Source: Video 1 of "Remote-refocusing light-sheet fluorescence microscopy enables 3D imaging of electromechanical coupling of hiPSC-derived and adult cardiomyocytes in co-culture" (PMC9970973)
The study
The authors use a custom light-sheet fluorescence microscope, which refocuses remotely so that the sample is not moved, to film calcium in 3D in human induced pluripotent stem cell-derived cardiomyocytes (hiPSC-CM), alone and in co-culture with adult rat ventricular cardiomyocytes.

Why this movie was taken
It is part of the basic description of hiPSC-CM cultured alone, with no adult cells, in an acquisition without electrical pacing. The cells (from the IMR90-4 line) are on a fibronectin-coated plastic coverslip. Green is Fluo-4, a calcium indicator that is brighter when calcium rises; magenta is CellMask Orange, a plasma membrane stain. The three labelled panels are orthogonal cuts through the same merged volume: YX (bottom, the plane parallel to the coverslip), YZ (top left) and XZ (top right), the last two being side views. Volumes were taken at 4 per second (0.25 s apart); the printed clock runs from 0.0 to 14.5 s. Playback is 2× real time. Scale bar 20 µm.

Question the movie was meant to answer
Does calcium change in unpaced hiPSC-CM over the recording, and if so when and in which cells?

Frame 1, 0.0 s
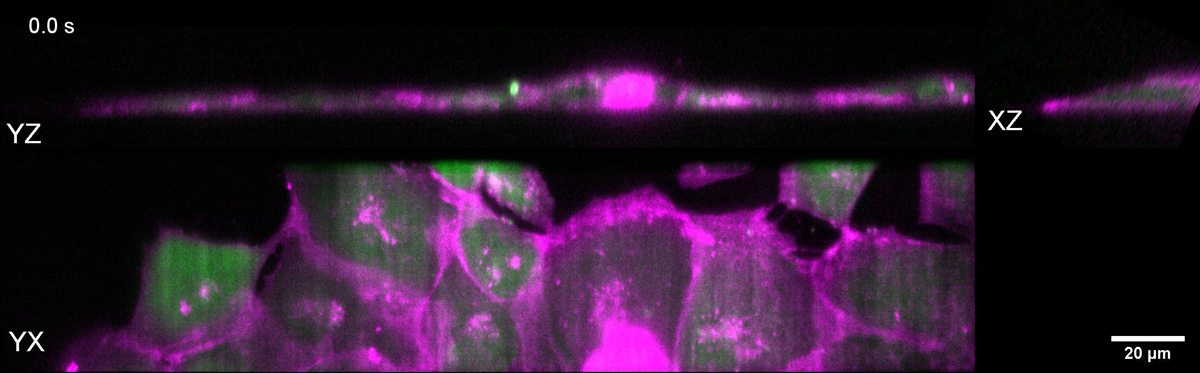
These human stem cell-derived cardiomyocytes form a thin, spread sheet on fibronectin, with CellMask Orange tracing the membranes where neighbours meet and the free edges beside gaps. In side view the sheet is only a few micrometres thick, except at one thick, intensely stained body, probably a rounded or dying cell with permeable membranes. Bright CellMask clusters inside many cells are probably endocytosed membrane gathered near the nucleus.

In cardiomyocytes generally, an action potential opens L-type calcium channels, and the entering calcium triggers ryanodine receptors to release more from the sarcoplasmic reticulum; SERCA and the sodium-calcium exchanger then clear it. Immature hiPSC-CM often fire without a pacemaker, and gap junctions can spread that excitation between cells. With no pacing here, any Fluo-4 rise must arise from the cells themselves, and its timing will show whether they act together or alone.

At this moment most cells hold dim Fluo-4, consistent with resting, diastolic calcium. A cell at the sheet's margin is clearly brighter throughout its cytoplasm, as are a few along the upper edge. They may have higher calcium, or simply more dye, since Fluo-4 is not ratiometric; one frame cannot separate these. The fine parallel stripes are probably light-sheet shadows, not sarcomeres.

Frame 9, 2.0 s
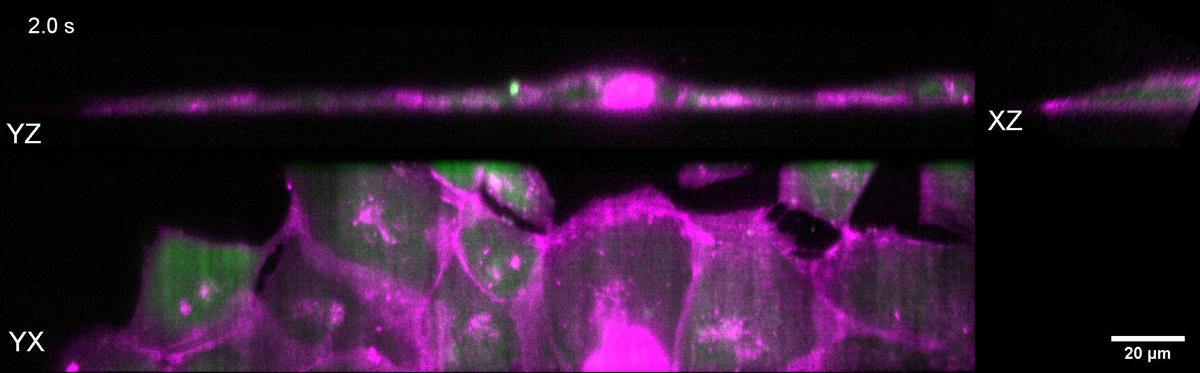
The cells fire no calcium transient in these two seconds; instead Fluo-4 slides gently downward. The bright marginal cell dims gradually, by about 14%, with no wave crossing it, yet stays well above its neighbours. The far-right cell and the small rounded cell also lose signal, while CellMask holds steady and the membranes do not visibly shorten.

One cell does not follow: the CellMask-rich, granular cell across the slit from the small rounded cell keeps its Fluo-4 constant under the same light. Bleaching should have dimmed it too, so the cells are more likely finishing recovery from a beat before recording began, with SERCA and the sodium-calcium exchanger lowering cytosolic calcium together. The steady cell may hold its dye differently, so some bleaching is not excluded. A transient rising from this lower baseline would show that the dimming cells are excitable.

The marginal cell's persistent excess is probably partly heavier dye loading, though sustained high calcium is possible.

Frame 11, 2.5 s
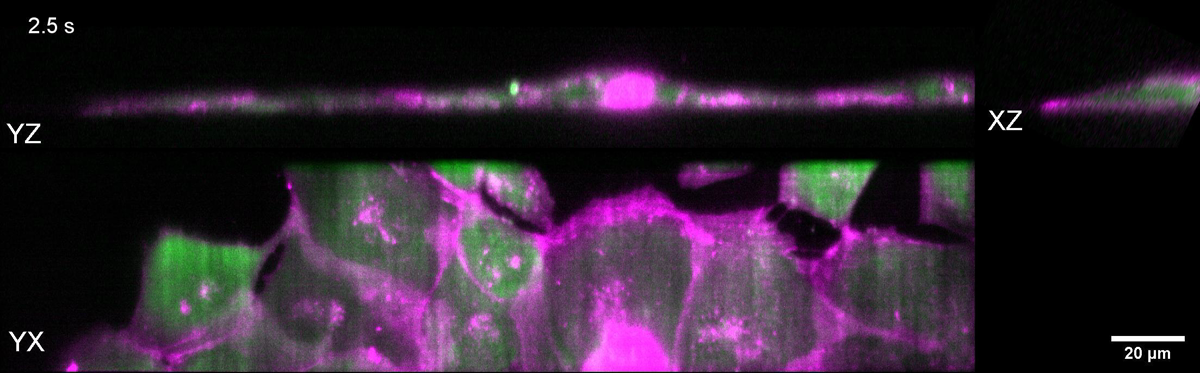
The sheet now fires a spontaneous calcium transient. Fluo-4 stays low through 2.2 s, then rises by the next volume in nearly every cell. Relative to their resting signal, dim cells gain as much as bright ones: the marginal cell rises by about 57%, its neighbour by about 75% and the far-right cell by about 59%. The CellMask-rich cell across the slit from the small rounded cell stays flat, which excludes a change in illumination and suggests that it is damaged, uncoupled or not a working myocyte.

Thin cell margins brighten ahead of the thicker, probably nuclear centres. In other hiPSC-CM, calcium also rises first at the periphery and reaches the centre later, as expected without T-tubules [PMC3567046, PMC5808345]. No front crosses the sheet; diffusing calcium waves, at about 100 µm/s, would need more than two seconds. A shared action potential, probably carried through gap junctions, fits better, opening L-type channels in every coupled cell almost together. At 0.25 s per volume, the initiating cell cannot be identified. No clear shortening is visible.

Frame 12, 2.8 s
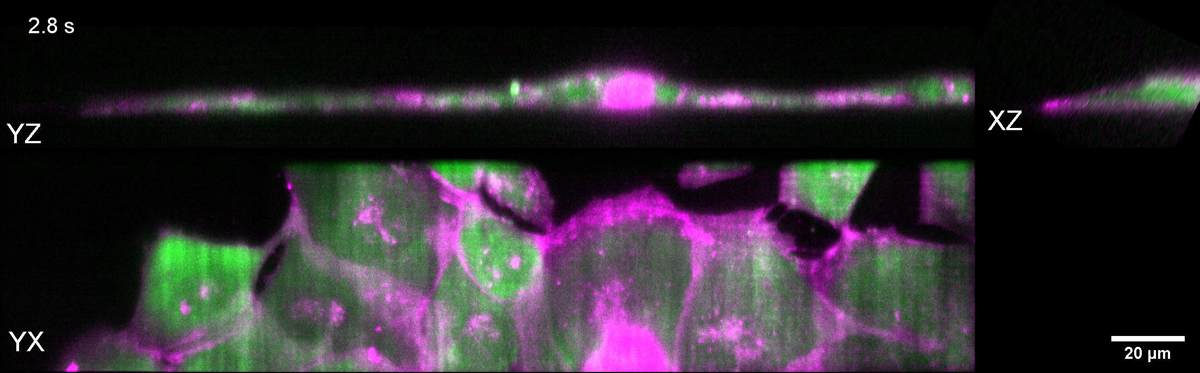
The transient is still climbing, so most cells are adding calcium to their cytosol faster than SERCA and the sodium-calcium exchanger remove it. Fluo-4 brightens further in the marginal cell and its neighbour, the small rounded cell, the broad cells and the far-right cell. The cells are not all at the same stage: in the previous volume the triangular upper-edge cell had already made most of its rise, whereas the far-right cell had made only about a quarter of what it has ahead by 3.0 s or soon after. That may reflect slower release, a short conduction delay, or the slices of one volume being taken at slightly different moments; 0.25 s sampling cannot decide.

A rise spanning two volumes suits immature hiPSC-CM, which lack a regular T-tubule network and have slower upstrokes than adult cells [PMC5808345]. Fluo-4 binding may also smooth the rise. Whether this is the peak is not yet known.

Membranes, gaps and CellMask clusters stay in place, so contraction is too small to see, perhaps restrained by adhesion or blocked by a myosin inhibitor, which this study adds to some samples.

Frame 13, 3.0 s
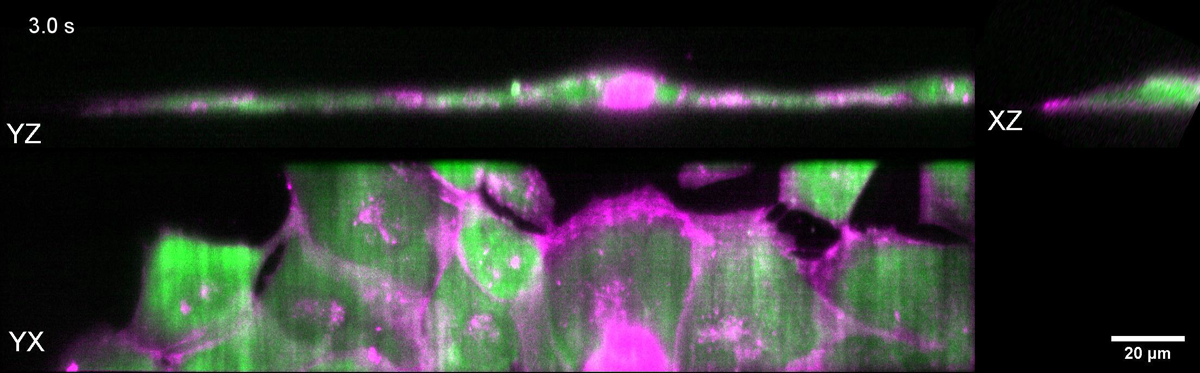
The transient is still rising at 3.0 s, so calcium entry and release outpace clearance across the sheet for a third volume. Fluo-4 climbs again in the marginal cell, which nears display saturation and may hide part of its gain, and clearly in its dim neighbour, the broad cells and the far-right cell. Because strongly and weakly stained cells are still climbing together, a shared, slow upstroke now looks more likely than late recruitment of the dim cells, although small delays remain unresolved.

A rise of about half a second or more is slow for a cardiac transient; weakly coupled release, a long action potential or Fluo-4 buffering could each contribute. Within the marginal cell and its neighbour, a rounded region stays dimmer than the surrounding cytoplasm. It is probably the nucleus, which in other cardiomyocytes fills more slowly as calcium diffuses in, though cell thickness or dye distribution could also explain it. Membranes still show no clear shortening.

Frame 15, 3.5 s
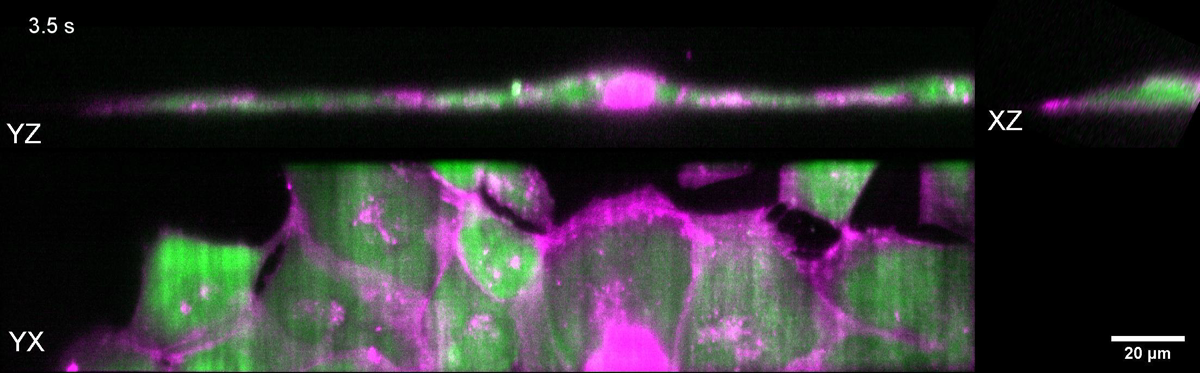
The transient has passed its peak, and the sheet has entered the decay phase: clearance now exceeds calcium entry and release. Fluo-4 is near its maximum around 3.0 to 3.2 s and has fallen by 3.5 s in the marginal, broad and far-right cells, which turn over within about one volume of each other, as expected if a shared action potential set the timing. The smallest upper-edge cell is ahead of them: it peaked near 2.8 s and is already most of the way back, so the cells share a trigger but not the same clearance rate.

Elsewhere the decline is gradual. SERCA and the sodium-calcium exchanger are probably doing most of the removal; limited SERCA activity, common in immature hiPSC-CM, or slow calcium release from Fluo-4 could make it slow. Bleaching would not explain it, because the unresponsive CellMask-rich cell keeps its signal under the same light. CellMask outlines and gaps hold their positions, so no clear shortening or relaxation accompanies the turn.

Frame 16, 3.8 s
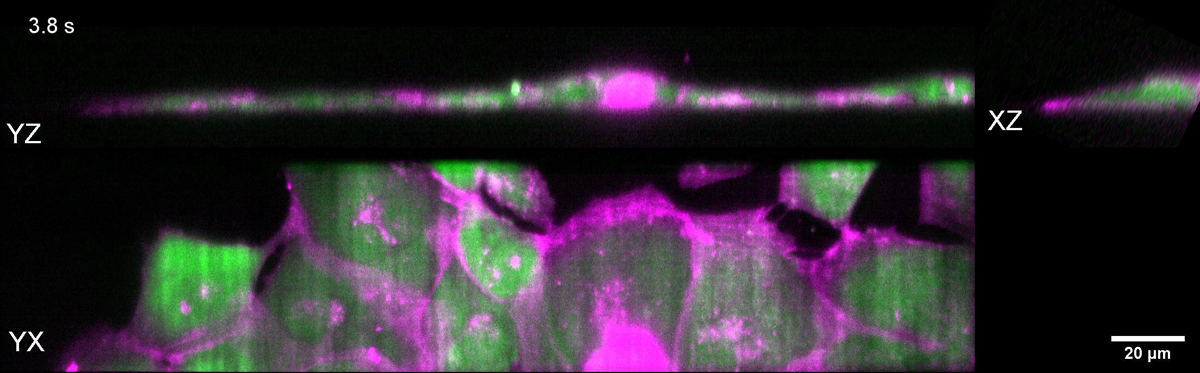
The sheet keeps clearing calcium, with no second release: Fluo-4 drops again by 3.8 s in the broad cells, the far-right cell, the upper-edge cells and, more modestly, the marginal cell, whose brightest part is close to display saturation and may understate its loss. The cells decline together, consistent with one shared beat ending, and SERCA and the sodium-calcium exchanger probably still drive the fall.

Clearance looks uneven inside some cells. In the marginal cell's neighbour, the cytoplasm fades more than a rounded area beside the CellMask cluster, which now stands out as relatively brighter. This supports the earlier suggestion that it is the nucleus: with no SERCA inside, a nucleus would lose calcium mainly by diffusion through its pores, lagging the cytoplasm on the way down as well as up. Scarce CellMask there may exaggerate the contrast, and Fluo-4 can behave differently in nuclei.

Membranes and gaps remain in place, so relaxation is still not visible.

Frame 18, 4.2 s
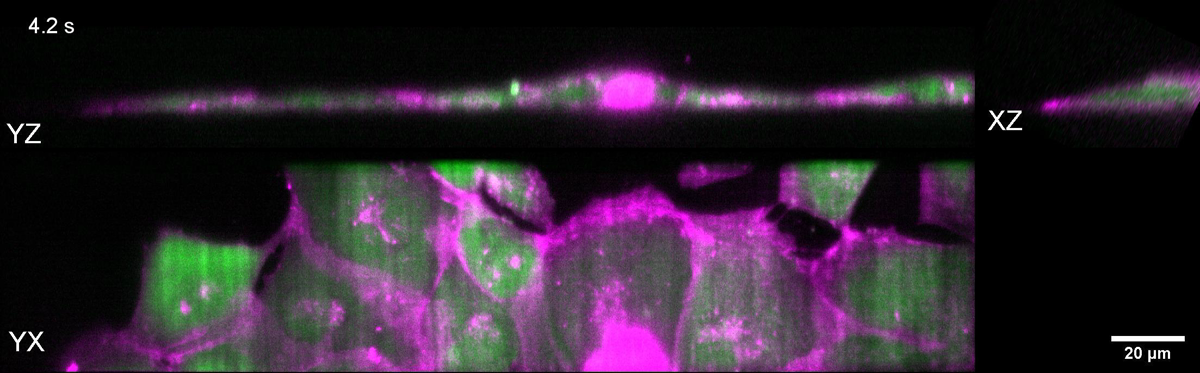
The sheet is still relaxing from the same beat, and no cell re-fires, but cells clear calcium at different speeds. Fluo-4 falls through both new volumes in the marginal cell, the small rounded cell, the broad cells and the far-right cell, while the smallest upper-edge cell is already back at its resting level. The marginal cell now dims clearly below display saturation, so its modest earlier loss was probably partly masked.

About a second after the peak, decay is still incomplete in most cells; the marginal cell needs about 1.2 s to lose half its rise. That suits limited SERCA capacity, with the sodium-calcium exchanger sharing the load. Different SERCA levels, surface-to-volume ratios or Fluo-4 buffering could each set the spread between cells.

In the marginal cell, the bright cytoplasm fades more than the dimmer area around the CellMask clusters, evening out their contrast; in its neighbour, the rounded area stays brighter than the surrounding cytoplasm. Both fit a nucleus that loses calcium later. Membranes and gaps hold still, so mechanical relaxation remains undetected.

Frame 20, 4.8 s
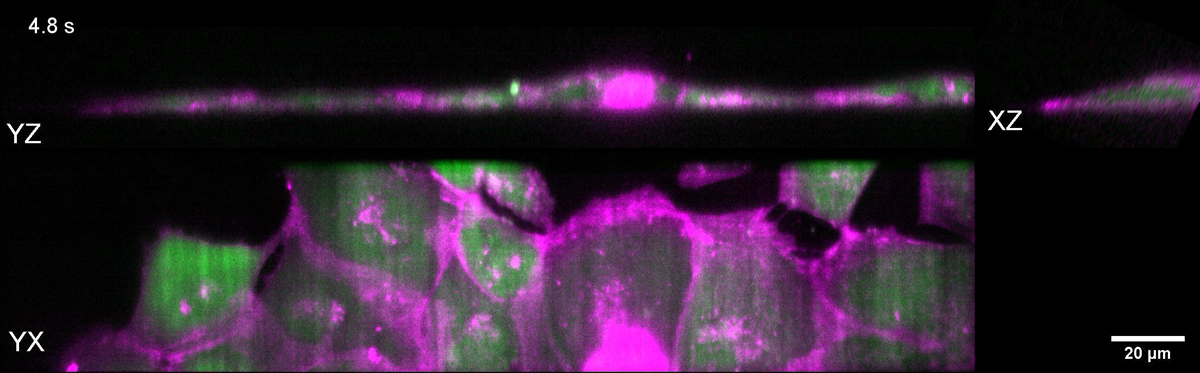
The sheet is in the late tail of the same beat, still lowering its calcium, with no cell re-firing. Fluo-4 slips further in each new volume in the marginal cell, and more faintly in the small rounded cell, the broad cells and the far-right cell. The broad cells have little left to lose, while the marginal cell stays far brighter, as it was before the beat.

A long, shallow tail is expected because SERCA and the sodium-calcium exchanger slow as their substrate falls, and calcium leaving buffers, including Fluo-4, partly refills the cytosol. This even dimming resembles the opening two seconds, which strengthens the idea that the recording began during recovery from an earlier beat. Bleaching could still add to it; the level reached before any next beat, compared with that at 2.2 s, would help test this.

The neighbour's probable nucleus remains slightly brighter than its cytoplasm, so its lag persists. Membranes and gaps show no clear movement.

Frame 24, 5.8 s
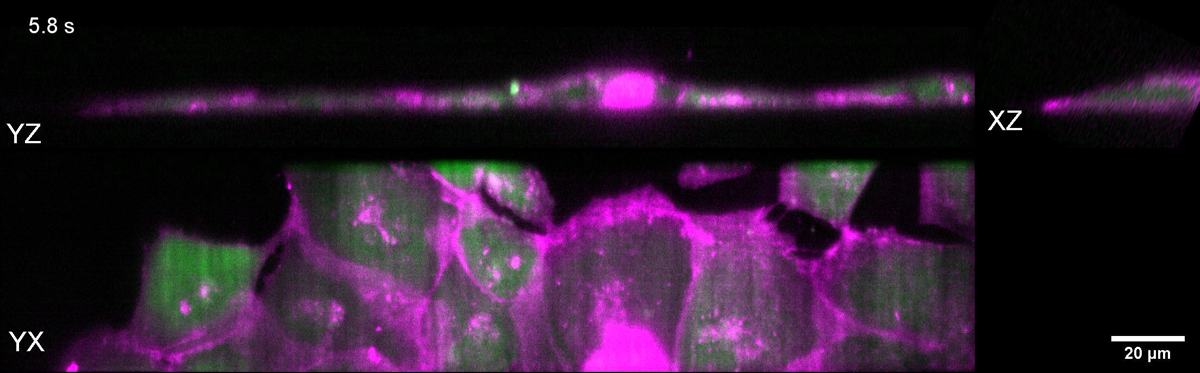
Between beats the sheet as a whole stays quiescent, and calcium keeps settling toward its diastolic level, but release is not wholly silent. Fluo-4 declines slowly and evenly in the marginal cell, with smaller losses in the small rounded, broad and far-right cells. In the far upper-edge cell, a spot a few micrometres wide brightens by about 30% at 5.5 s and is gone in the next volume, without spreading and without any CellMask change. This is probably a local release from a cluster of ryanodine receptors; spontaneous sparks are known in hiPSC-CM [PMC3567046].

The last upstroke began between 2.2 and 2.5 s, so the next beat is already more than about 3.3 s behind it, a slow intrinsic rhythm of under about 18 beats per minute. Pacemaker currents may be depolarising the membrane during this pause, but Fluo-4 would not report that until calcium channels open.

The neighbour's probable nucleus is still brighter than its cytoplasm, much as it was before the beat, so most of the remaining contrast is probably fixed, from dye distribution or scarce CellMask there. Membranes and gaps remain still.

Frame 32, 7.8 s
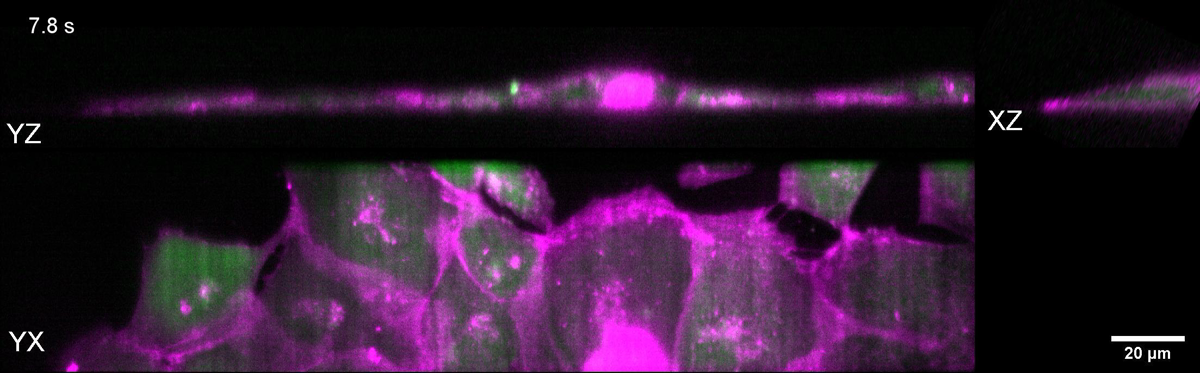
No cell beats during these two seconds, yet two upper-edge cells keep releasing calcium locally. In the far one, a spot about 3 to 4 µm wide brightens by about a third at 6.0 s, the whole cell is slightly brighter at 6.2 s, and new spots appear elsewhere in it at 7.5 and 7.8 s. The triangular cell beside it shows weaker spots at 6.8 and 7.0 s. Each spot lasts about one volume, and CellMask does not change there. These are probably ryanodine receptor releases too sparse to ignite a wave; a myosin inhibitor, if present, could favour them, as blebbistatin does in other iPSC-derived cardiomyocytes [PMC13481002].

Elsewhere clearance is nearly complete. The marginal cell returns to the level it held at 2.2 s, so bleaching has cost it no measurable signal and its slow drift was mainly falling calcium. The broad cell beside the far-right one instead settles about a tenth higher than before the first beat.

The pause since the last upstroke now exceeds 5.2 s, lowering the ceiling on this rhythm to about 11 beats per minute if it is regular. Membranes and gaps stay still.

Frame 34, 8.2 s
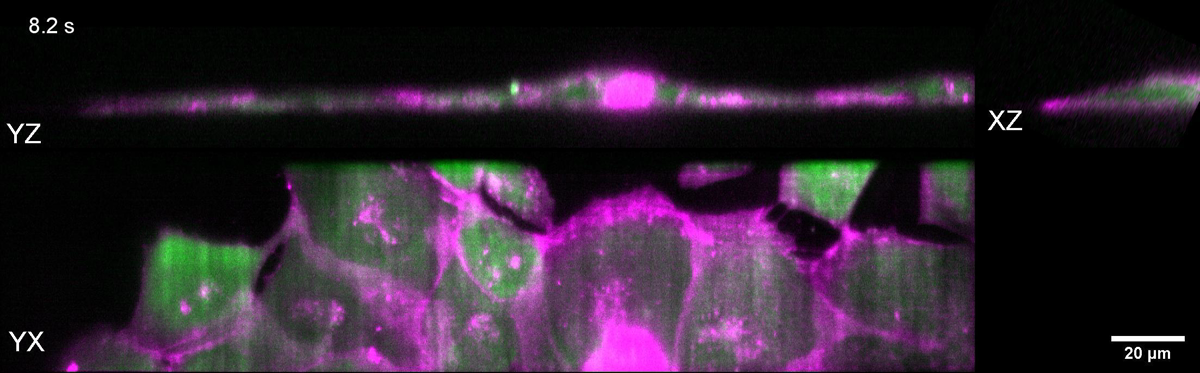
The sheet fires a second spontaneous beat. Fluo-4 is still diastolic at 8.0 s, apart from another local release in the far upper-edge cell, then rises by 8.2 s in the marginal cell, the small rounded cell, the upper-edge cells, the broad cells and the far-right cell. The CellMask-rich cell again does not respond. Cells scattered across the field rise within one volume, as expected from a shared action potential, with the triangular upper-edge cell again furthest along and the far-right cell least. The local releases before the beat are suggestive of a trigger, but similar ones earlier led to none.

The interval between upstrokes is about 5.5 to 6 s, or roughly 10 beats per minute if regular. The marginal cell's brightness at the start of the recording matches its level about 4 s after the first upstroke, so the opening decline was probably the tail of a beat about 4 s before recording began.

In the neighbour, cytoplasm brightens more than the rounded area, reversing their earlier contrast. Fixed dye differences cannot explain that, so a nucleus filling later by diffusion is better supported. No shortening is clear.

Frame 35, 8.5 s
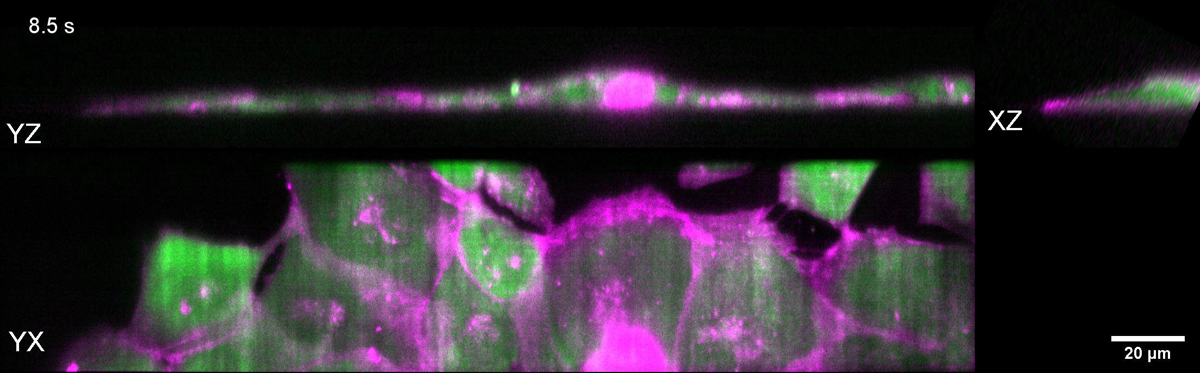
The second beat is still in its upstroke, so calcium entry and release continue to outpace SERCA and the sodium-calcium exchanger across the sheet. Fluo-4 climbs again by 8.5 s in the marginal cell and its dim neighbour, and also in the broad, far-right and upper-edge cells, with no front passing between them. The first beat also kept climbing past its first bright volume, so the slow rise appears to be a repeatable property of these cells. Weakly coupled release, expected with few T-tubules, remains a likely cause, though Fluo-4 buffering would repeat just as faithfully.

In the marginal cell, the cytoplasm gains more than the area around the CellMask clusters, and the neighbour's rounded area also stays darker than its surroundings. Both fit nuclei still filling by diffusion, although cell thickness may add to the contrast. Membranes and the gap between these cells hold their shape, so no shortening is detectable despite the calcium rise.

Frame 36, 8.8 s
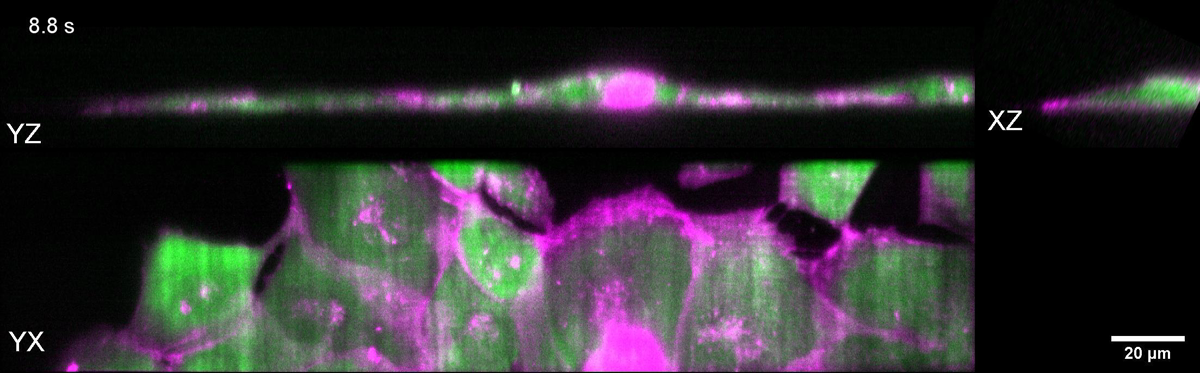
The second beat is still building at 8.8 s, so calcium entry and release exceed removal for a third volume. Fluo-4 rises again in the marginal cell and its neighbour, and also in the broad and far-right cells, though the gain in the marginal cell's brightest cytoplasm may be understated near display saturation. The first beat also climbed through three bright volumes, so a rise of about half a second or more now looks reproducible. That is expected if each action potential engages the same slow release machinery, with sarcoplasmic reticulum stores probably refilled during the long pause.

The added signal is mostly cytoplasmic: a dimmer area around the marginal cell's CellMask clusters becomes better defined, and the neighbour's rounded area still lags its surroundings. This fits nuclei fed by diffusion, although saturation and thickness limit the comparison in the marginal cell. Whether this is the peak needs the next volume. Membranes and the intervening gap show no detectable shortening.

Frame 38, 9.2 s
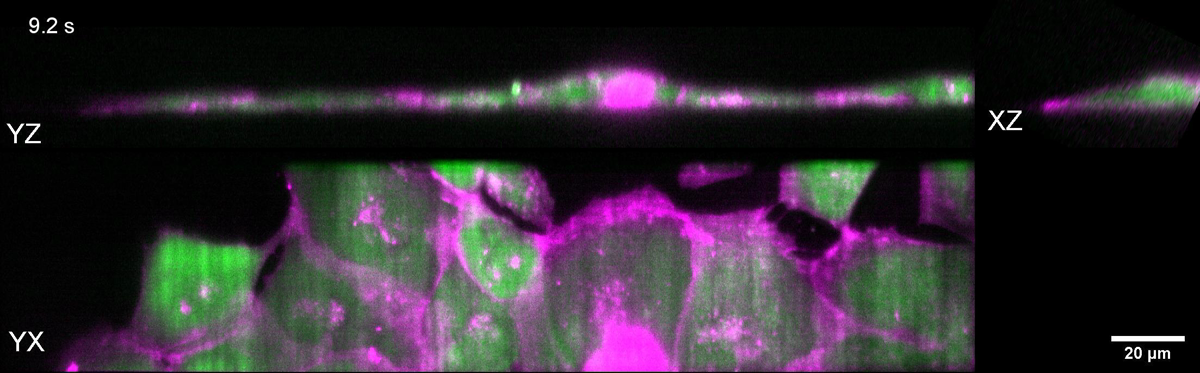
The second beat has turned over: SERCA and the sodium-calcium exchanger now remove calcium faster than it enters and is released. Fluo-4 is highest around 8.8 s and already slipping by 9.0 s in the marginal cell, the upper-edge cells and the broad cells; the far-right cell holds level through 9.0 s, and all fall by 9.2 s. These separated cells turn within about one volume of each other, again as expected if a shared action potential sets the timing.

The slow rise and gradual decay repeat, but the beat is smaller: the Fluo-4 rise is about a fifth below the first beat's in most cells, although resting levels before the two beats were the same or slightly higher. Bleaching would have lowered those levels too, so less calcium was probably released. Stores not fully reloaded, or partly drained by diastolic leak, could do this.

In the marginal cell's neighbour, the cytoplasm fades towards the level of the darker rounded area, the early step expected before a slower-clearing nucleus becomes the brighter compartment. Membranes and gaps still hold position, so no mechanical relaxation is detectable.

